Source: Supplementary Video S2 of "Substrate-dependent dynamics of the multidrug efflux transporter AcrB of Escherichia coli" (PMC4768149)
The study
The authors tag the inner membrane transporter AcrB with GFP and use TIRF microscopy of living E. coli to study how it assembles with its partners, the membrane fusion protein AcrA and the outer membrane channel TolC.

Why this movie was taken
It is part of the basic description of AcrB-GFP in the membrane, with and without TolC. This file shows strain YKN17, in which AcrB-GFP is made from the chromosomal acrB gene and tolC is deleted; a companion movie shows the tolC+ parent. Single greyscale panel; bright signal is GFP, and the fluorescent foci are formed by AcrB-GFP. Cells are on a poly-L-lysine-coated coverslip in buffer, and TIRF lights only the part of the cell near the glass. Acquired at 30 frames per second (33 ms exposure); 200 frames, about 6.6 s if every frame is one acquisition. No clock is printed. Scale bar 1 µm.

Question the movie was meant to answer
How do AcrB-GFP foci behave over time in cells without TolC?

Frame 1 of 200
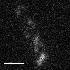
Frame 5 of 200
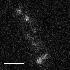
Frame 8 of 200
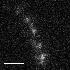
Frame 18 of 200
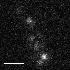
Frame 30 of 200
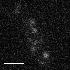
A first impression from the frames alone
Without TolC, AcrB foci are not fixed: they wander slowly, and the whole pattern is replaced within 1–2 s. Seen: foci that can be followed shift about 0.15–0.25 µm in 0.3–1 s (the far-half focus in frames 77–95, a mid-cell group in frames 171–180). The layouts in frames 37, 77, 133 and 200 have few positions in common. Established: outer-membrane proteins move little, so docking to TolC could immobilise AcrB. Inference: AcrB still clusters without its outer-membrane partner but loses its fixed position. According to the notes, foci in the tolC+ companion movie keep their places. The comparison is one cell against one cell.

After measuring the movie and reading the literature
Drug-pump spots drift without their outer channel
In the one filmed E. coli cell lacking the outer-membrane channel TolC, spots of the drug pump AcrB drift and their pattern is largely replaced in 1–2 s, whereas in two filmed cells with TolC most stay put for seconds; the source paper already reports and measures this.

AcrB sits in the inner membrane and, with AcrA, joins the outer-membrane channel TolC. The first reader noticed that without TolC the AcrB-GFP foci do not hold their places. In the one ΔtolC cell available this is correct. Its pattern correlation falls to 0.31 at 1 s, 0.14 at 2 s and near zero at 3 s; in the tolC+ cell it is still 0.93, 0.85 and 0.81, and in the TolC-complemented cell 0.90, 0.84 and 0.77. Dimming the tolC+ movie to half does not produce the loss. Blinking of fixed foci could lower the correlation, but it would not broaden the correlation peak. The peak broadens in the ΔtolC cell (apparent D 0.0047 µm²/s, against 0.0004 ± 0.0014 for simulated fixed blinking foci) and not in the two TolC-containing cells. Some turnover may still be blinking, and a small part may be cell movement, because aligning frames recovers slightly more than a rotated null.

Of the two cited examples, the focus in frames 77–95 moves about 0.25 µm as stated. In frames 171–180 one focus moves about 0.2 µm while its neighbours barely move. My estimates of mobility are lower than the authors' 0.035 µm²/s, and my tracker has more error than theirs: half the tolC+ tracks and most complemented tracks exceed their cut for 'mobile'.

The likely explanation is that undocked AcrB diffuses. The complemented cell shows that TolC is needed for stillness. Docking as the mechanism is inferred: no fixed cells or docking mutants are filmed, and the co-localisation image is one crowded still. In the AcrD movie one of two cells with TolC also loses its pattern, so mobility alone does not mean TolC is missing. 'Clusters' goes beyond the evidence, since stationary foci are mostly read as single trimers.

This is the source paper's opening result: the abstract states it, Figure 1c–e and Supplementary Figure S3 plot it for 25 foci per strain. Nothing of it is left as new.

One detail is not discussed there. Three ΔtolC foci stay almost fixed for 1.2–1.7 s in frames 129–180. Free diffusion at 0.015–0.025 µm²/s never gave as many long dwells in 60 simulations, but slower diffusion did in 3–18%, and the result depends on the radius. Cryo-tomography has AcrA touching peptidoglycan without TolC. One cell and a window chosen after looking make this a weak lead.

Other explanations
1. Whole-cell drift or wobble: may contribute, because alignment recovers more than a rotated null (0.51 versus 0.34 at 1 s; 0.41 versus 0.24 at 3 s; some of that gain is expected when foci really persist), but aligned values stay far below unaligned S1 (0.93, 0.85). About 3% as main cause.
2. Dimmer image: rejected; S1 dimmed to half keeps its pattern. About 1%.
3. Blinking, bleaching or foci entering and leaving the TIRF field: could produce much of the amplitude loss, since the simulated blinking curve resembles it, but not the broadening (0.0047 against 0.0004 ± 0.0014). Probably a part of the turnover; about 3% as sole cause.
4. Indirect change of the envelope in ΔtolC rather than lost docking: not excluded; complementation shows TolC dependence only. About 5%.
5. More AcrB-GFP in ΔtolC outnumbering anchors: the blot shows the YKN17 band similar to or somewhat stronger than YKN12, with no loading control shown (Fig. S2); irrelevant when no TolC is present.

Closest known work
PMC4768149 (opened, the source): same strains and movie, same conclusion, 25 foci per strain. Nothing of the main finding is left as new; only my pattern-correlation measure differs.
PMC6570770 (opened in passages): cryo-ET shows AcrAB without TolC, AcrA touching peptidoglycan, and proposes the subcomplex walks along it until it meets TolC; structural, no live mobility.
PMC5147803 (opened in passages): tracking of FepA and TonB in live E. coli shows confined motion; different proteins.
PMC13095208 (opened by keyword only, no match for mobility).

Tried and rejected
Duplicate frames (none); rigid drift (cannot explain most of the loss, small part possible); brightness (dimmed S1 unchanged); frame shuffling as null; blinking as the only cause (does not broaden the correlation peak); two-state pauses (suggestive, depend on radius and D, post hoc). My tracker is not comparable with the paper's: its localisation error puts 52% of S1 and 94% of S3 tracks above the paper's mobile cut, and its 4-pixel linking limit biases mobile tracks low.

